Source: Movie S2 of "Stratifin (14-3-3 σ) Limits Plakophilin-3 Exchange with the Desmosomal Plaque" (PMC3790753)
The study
The authors work with cultured human squamous epithelial cells and ask whether stratifin (14-3-3 sigma) has any part in the behaviour of plakophilin-3, a protein of the desmosomal plaque (desmosomes are cell-cell adhesive junctions). They use binding assays, photobleaching, adhesion and migration tests.

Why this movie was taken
It is a representative FRAP (fluorescence recovery after photobleaching) experiment on one cell-cell border. The cells are A431 carcinoma cells expressing plakophilin-3/GFP (green; marks plakophilin-3 in the cytosol and at cell-cell borders) and an shRNA that lowers stratifin. A companion movie shows cells with a control shRNA. GFP at a border was bleached with a laser, then z-stacks were collected every 10 s for 15-20 min, deconvolved and collapsed into projections. Single panel, 100 frames, no printed clock; which frame is the bleach, and which border was bleached, are not stated. Scale bar 10 µm.

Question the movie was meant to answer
After bleaching, what happens to the plakophilin-3/GFP signal at the cell-cell border over time in cells with lowered stratifin?

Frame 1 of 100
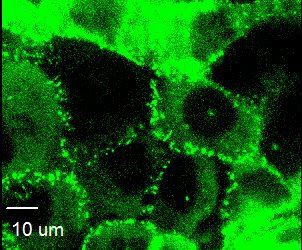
These A431 cells form an epithelial sheet held together by desmosomes, where cadherins (desmogleins and desmocollins) join neighbouring cells and a cytoplasmic plaque ties them to keratin filaments. Plakophilin-3, an armadillo-repeat plaque protein, is known to bind both the cadherins and desmoplakin, helping junctions cluster, and it also has a soluble pool. 14-3-3 proteins typically bind phosphorylated partners, so stratifin could influence how plakophilin-3 divides between cytosol and plaque. Bleaching destroys GFP fluorescence without removing the protein, so any recovery would require unbleached plakophilin-3/GFP to arrive from cytosol or neighbouring membrane and replace bleached molecules, or to add to the plaque.

Here the cells hold both pools. Plakophilin-3/GFP lines the borders as separate puncta and short bars, probably desmosomes or clusters of them, while a diffuse cytosolic signal surrounds largely excluded nuclei. The central cell shows this well, with dense puncta along its left and lower borders and a small nuclear spot of uncertain meaning. Expression varies widely: some cells are saturated and others nearly dark, so borders draw on unequal supplies of fluorescent protein. No border has an obvious bleached gap, so this is probably the pre-bleach state. Stratifin loss itself is not visible.

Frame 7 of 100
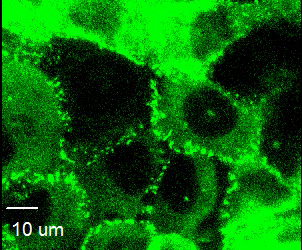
The junctions stay in place over this interval, about a minute if each frame is one 10 s stack. Individual plakophilin-3 puncta along the central cell's left and lower borders, and around the lower-left cell, keep their positions and spacing, as expected of plaques anchored to cadherins and probably keratin. Near the lower-left three-cell meeting point, a cluster trails a slightly more continuous thin tail, but this is too small to separate from a shift in focus.

Plakophilin-3/GFP rises in every cell at once, by about 20% in the left-hand and lower-left cells and similarly at borders. A rise shared by separate cells with such different expression is more likely a change in detection or display than new protein or recruitment to plaques. It also means that brightness here is best compared between cells within a frame. Stable plaques need not hold immobile protein: plakophilin-3 could be entering and leaving each plaque at equal rates, and only a bleached region would reveal that exchange. No single border abruptly darkens or refills on its own.

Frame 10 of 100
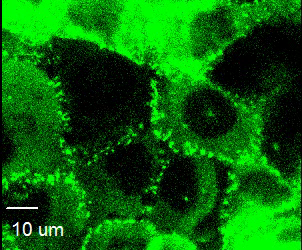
The junctions largely hold their arrangement over this roughly 30 s interval, but plakophilin-3 rearranges locally at the three-cell meeting point on the lower left. There the bright cluster loses its thin tail, shifts a micrometre or two along the contact, and ends as a compact spot with smaller separate puncta nearby. The change builds over successive frames, so it is probably more than noise. A ruffling membrane entering or leaving the imaged depth would explain such quick changes of shape; plaques sliding or splitting as the contact moves are also possible. The dotted border beside it and the central cell's left border keep nearly the same puncta, so this is not sheet-wide remodelling.

Cytosolic plakophilin-3/GFP stays nearly level overall. It dips by about 5% in the last frame in every cell and at borders alike, so the dip reports a change in detection rather than protein loss from any one cell. No border shows an abrupt bleach or clear refilling, so these frames still give no measure of exchange in stratifin-depleted cells.

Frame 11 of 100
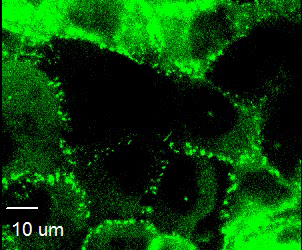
The bleach happens here: the laser destroys GFP fluorescence at the central cell's left border, next to the nearly dark neighbour. In one frame step the dense puncta there vanish, leaving a short streak at the lower corner. The streak was present before and is probably plaque just outside the bleached area rather than early recovery. The plakophilin-3 itself, and presumably the desmosomes, should still be in place.

The cytosolic signal beside the border is lost too, falling to almost nothing even next to the surviving streak, while the streak and the lower-border puncta remain. That fits a soluble pool mixing through the bleached zone within seconds while plaque-bound protein stays put. Beyond the nucleus the cytosol dims by about a third, but untargeted cells to the left and below dim by 40% or more, so that part is a field-wide change in detection and does not show mixing that far. The bright cell above dims most at its edge nearest the border, where the laser may have caught it. Any refilling must now draw on a smaller fluorescent supply, which will limit its brightness.

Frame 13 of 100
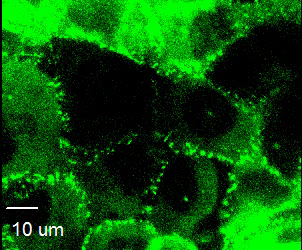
Recovery begins within about 20 s of the bleach, assuming 10 s frames. Fluorescent plakophilin-3 returns to the central cell's left border, first as a trace beside the dark neighbour, then as a faint dotted line, clearest in its upper half. Small puncta also appear next to the surviving streak at the lower corner.

The cytosol behind this border regains a thin haze, so the nucleus again stands out as a darker oval. Haze and border puncta appear together, which suggests that soluble protein diffuses in from the unbleached right side and some binds existing plaques at once. The nearly dark neighbour probably contributes little. Lateral movement along the membrane is less likely to explain mid-border puncta this soon.

Unbleached cells to the left and below also regain 35-45% in the same 20 s, so much of their dimming at the bleach was a change in detection, and part of the early rise at the border is too. The border's own return is far steeper, because it starts from almost nothing, yet it stays below a tenth of its pre-bleach signal.

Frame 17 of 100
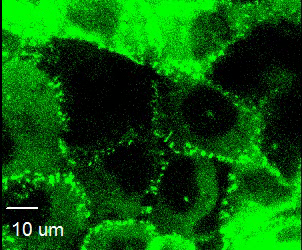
Exchange at the bleached junction continues. About a minute after the bleach, plakophilin-3/GFP marks the central cell's left border as a nearly continuous row of puncta. The signal builds over successive frames along the whole length rather than advancing from the ends. This favours binding from the cytosol over sliding along the membrane, and the discrete spots fit fluorescent molecules replacing bleached ones in plaques that stayed in place, although added binding could contribute.

The cytosol behind the border roughly doubles but remains much dimmer than beyond the nucleus. Relative to untargeted cells, the far side loses about a tenth meanwhile, as expected if its fluorescent protein is mixing toward the border. Border and nearby cytosol have each regained about 30% of their earlier level, so supply may set the pace. Untargeted cells brighten by only 15-25% while the border rises more than threefold, so a field-wide change cannot explain it.

The bright cluster at the lower-left three-cell point jumps between places and shapes within single frames, once vanishing and reappearing lower down. Moving membrane is therefore likelier than a lasting plaque rearrangement.

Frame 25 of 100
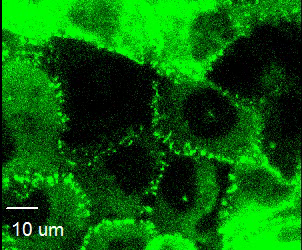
Plaques along the bleached border keep taking up fluorescent plakophilin-3, though more gradually than in the first minute. By about 2 min 20 s after the bleach, the central cell's left border is a brighter, more closely filled row of puncta, at a little under half its pre-bleach signal, and more spots surround the streak at its lower corner. The filling still shows no front moving in from the ends, which further supports supply from the cytosol.

The soluble pool beside the border rises with it, to about 40% of its earlier level, while the far side has lost 15-20% relative to untargeted cells and is still about twice as bright. Because plaque and adjacent cytosol climb together, the slowing gain probably follows the delivery of fluorescent protein at least as much as the release of bleached molecules. A fraction that never exchanges cannot yet be judged. The unbleached lower border holds its puncta.

At the lower-left three-cell point, the mobile cluster extends sideways once and then disappears, leaving only the fixed spots beside it. This fits a membrane fold retracting or leaving the imaged depth while neighbouring plaques remain anchored.

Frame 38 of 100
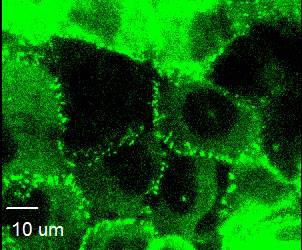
The bleached junction has entered a slow phase of exchange. By about 4 min 30 s after the bleach, plakophilin-3/GFP along the central cell's left border is only modestly stronger than at 2 min 20 s, up from a little under to a little over half its pre-bleach signal, mainly as fuller puncta in the lower half. The spots keep nearly the same places, so fluorescent molecules are probably still being swapped into existing plaques rather than new junctions forming.

Soluble protein behind the border rises by a similar proportion and is still only about half as bright as beyond the nucleus. The border therefore keeps tracking the pool that feeds it, and delivery could still be setting the pace. Slow release of bleached molecules, or a fraction that barely exchanges, could add to the slowing; a true plateau needs later frames.

Unbleached puncta on the lower border and around the neighbouring cells stay anchored. Cytosol on the far side and in the left-hand cell holds its level, so imaging itself is costing little fluorescence.

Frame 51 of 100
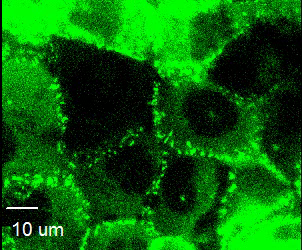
Exchange at the bleached junction now looks close to a plateau. By about 6 min 40 s after the bleach, plakophilin-3/GFP along the central cell's left border is little brighter than at 4 min 30 s. A few puncta in its lower half look fuller, but this barely exceeds the flicker between frames. The plaques there keep their places, so the junction itself appears stable.

The soluble pool also levels off, still about half as bright beside the border as beyond the nucleus. Neither the far side nor the untargeted cells fade, so imaging loss is not holding the border down. The border stops near the same fraction of its earlier signal as the cytosol beside it, about 55%, so the plateau may mainly reflect a smaller fluorescent supply, with a fraction that hardly turns over as an addition.

The unbleached lower border remodels locally. The open loop of plaque near its left end loses one limb over about a minute and becomes a single stub standing on the row, while the puncta beside it stay. Plaques probably merge or tilt there as the contact straightens, though a change in depth could look similar.

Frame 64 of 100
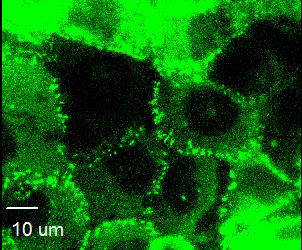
The bleached junction stays at its plateau. About 8 min 50 s after the bleach, plakophilin-3/GFP along the central cell's left border forms much the same row of puncta as at 6 min 40 s, with no gain beyond frame-to-frame flicker. At steady level, fluorescent molecules may still be entering and leaving these plaques at balanced rates. A stable brightness therefore does not show that exchange has stopped, nor how large any non-exchanging fraction is.

The soluble pool is steady too, in the central cell on both sides of the nucleus and in untargeted neighbours, and puncta on unbleached borders keep their brightness. Cumulative imaging bleaching is therefore small, and the level trace is unlikely to hide much continuing gain. The cytosol beside the bleached border still has only about half the signal found beyond the nucleus. A freely diffusing pool should have evened out by now, so some of the apparent cytosolic protein may be bound or cortical, or the cell may be thinner there. Plaques elsewhere hold their positions, so adhesion sites look stable at this resolution.

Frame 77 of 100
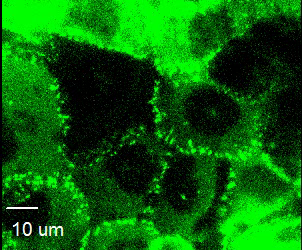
The bleached junction holds its plateau. About 11 min after the bleach, plakophilin-3/GFP along the central cell's left border keeps the same row of puncta as at 8 min 50 s, perhaps slightly thinner but within the flicker. Untargeted cells and borders also keep their signal, so the level trace reflects the junction itself rather than gain balanced by imaging loss.

Other changes are local. Inside the saturated cell at the lower right, one patch loses signal and stands out as a darker spot while the rest of the cell stays near its former level. A vesicle, a fold or thinner cytoplasm could exclude plakophilin-3 there. Near the central cell's right border, puncta become somewhat easier to pick out, with little change in the haze around them.

In the neighbour below the central cell, the dark strip beside its right border gradually lengthens into a nearly continuous gap, while the adjoining puncta stay put. The cytoplasm there is probably thinning or being displaced, since nearby cytoplasm does not fade as much, yet the adhesions remain anchored.

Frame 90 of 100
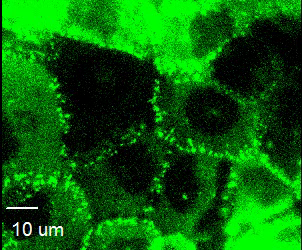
The bleached junction stays at its plateau. About 13 min 10 s after the bleach, plakophilin-3/GFP still marks the central cell's left border with the same puncta in the same places and no gain since 11 min. A large share of the signal therefore returned in the first few minutes, and the remainder is not arriving on this time scale. A level trace cannot separate a non-exchanging pool from a fluorescent supply that the bleach reduced.

Untargeted plaques do not fade. The straight border running away from the central cell's lower-right corner keeps its overall brightness, and its far stretch fills in, so the signal becomes more even along the contact. Plakophilin-3 may be accumulating there, or the contact may be tilting further into the imaged depth.

The gap in the neighbour below keeps darkening at its narrow neck, which supports thinning or displacement of cytoplasm there; its adjoining puncta remain anchored. In the saturated cell nearby, the dark patch stays distinct and the edge facing the gap begins to draw back, so cell shape is probably changing on both sides of this contact.

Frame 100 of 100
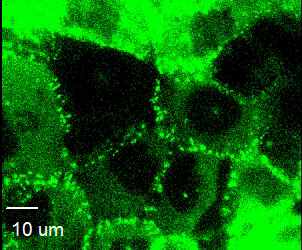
The bleached junction ends the recording at its plateau. About 14 min 50 s after the bleach, the central cell's left border keeps the puncta it had at 13 min 10 s, with no gain beyond flicker, at a little under 60% of its pre-bleach signal. Most visible return of plakophilin-3/GFP came in the first few minutes, probably from cytosol into plaques that stayed in place. Thus, with stratifin lowered, at least part of the plaque pool still exchanges. The cytosol beside the border ends at about the same fraction, so a reduced fluorescent supply alone could account for much of the shortfall. Whether exchange is larger or faster than normal needs many control and depleted borders.

Untargeted borders keep their signal to the end, and the straight lower-right border is now brighter and more even along its length.

In the neighbour below, the gap stays open and sharp-edged. The edge of the saturated cell across from it has drawn back slightly while that cell's interior brightens and its dark patch partly refills. Cytoplasm is probably being redistributed, or membranes are shifting in depth, but the adjoining plaques hold position, so local cell-shape change has not visibly disrupted adhesion.

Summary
Plakophilin-3/GFP in these A431 cells is split between a soluble cytosolic pool and desmosome-like plaques at borders. The plaques held position for the first 10 frames. At frame 11, about 1 min 40 s in at 10 s per frame, the laser erased the signal from the central cell's left border and the cytosol behind it, while the lower border kept its puncta.

Haze and faint border puncta returned within 20 s. A nearly continuous row was present by 1 min, was fuller by 2 min 20 s, and gained little after 4 to 7 min. Measured against untargeted cells, the border returned with a half-time of about a minute and levelled at about 55-60% of its earlier signal. It rose along the whole length rather than from the ends, so unbleached protein probably bound from the cytosol into plaques that stayed in place.

All cells brightened together before the bleach, dimmed together at it and regained their signal over the next 1-2 min. The companion control movie shows the same pattern, so it is a field-wide change in detection or display. Untargeted cells and borders then held their brightness to frame 100, so imaging loss was small.

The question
The movie answers partly. In this stratifin-depleted cell, plakophilin-3/GFP returns to the bleached border quickly but incompletely. Frame 1 shows dense, thick puncta and frame 11 none. Frames 13 and 17 show early return, and frame 25 a clear but thinner row. Frames 64 and 100 show a plateau, still less filled than before the bleach.

At least part of the plaque pool therefore exchanges within minutes. Desmoplakin, by contrast, was stable at desmosomes of cultured keratinocytes in other work [PMC3747223]. The border and the cytosol beside it rose together and stopped near the same fraction, about 55%. Delivery may therefore set the pace, and the smaller fluorescent supply could explain much of the shortfall; a stable pool may add to it. Saturated pre-bleach plaques make the recovered fraction an upper estimate, and GFP can also recover partly by itself after bleaching [PMC4169462].

In the control movie, measured the same way, one border recovered to about 65% with a similar half-time of roughly 1 to 1.5 min. One border per condition, in cells with different expression and geometry, cannot show what stratifin does.

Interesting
Cytosolic signal stayed at about half its earlier level beside the bleached border, while the far side of the nucleus fell only 10-20%, and the difference lasted to the end. In the control cell both sides met at about 60% after several minutes. Part of the cytosolic signal here may be bound or cortical and mix slowly, or a narrow or changing cell shape may mimic this. Confidence in the gradient is good, in its cause low, and two cells cannot tie it to stratifin. Bleaching cytosol alone, with free GFP as a control, would test it.

Small bright spots lie within the dark nuclear outlines of the central cell and the neighbour below. The central cell's spot is still visible at frame 11 beside the bleached zone, so it was not a freely mixing pool. A review states that plakophilin-3 had not been detected in nuclei [PMC2879962], but later work found it in nuclei of mouse embryonic stem cells [PMC3903613]. In projections these spots could also be protein above or below the nucleus. Confidence is low. Single z-planes with a nuclear marker and endogenous staining would decide.

Unbleached contacts remodel locally. A loop of plaque on the central cell's lower border becomes a single stub at about 5 min after the bleach, and in the neighbour below a dark gap lengthens from about 9 min while its border puncta stay anchored. Cytoplasm may thin and contacts straighten while desmosomes hold, or membranes may shift in depth. Confidence in the events is fair, in their cause low. Membrane and keratin markers in full z-stacks would help.

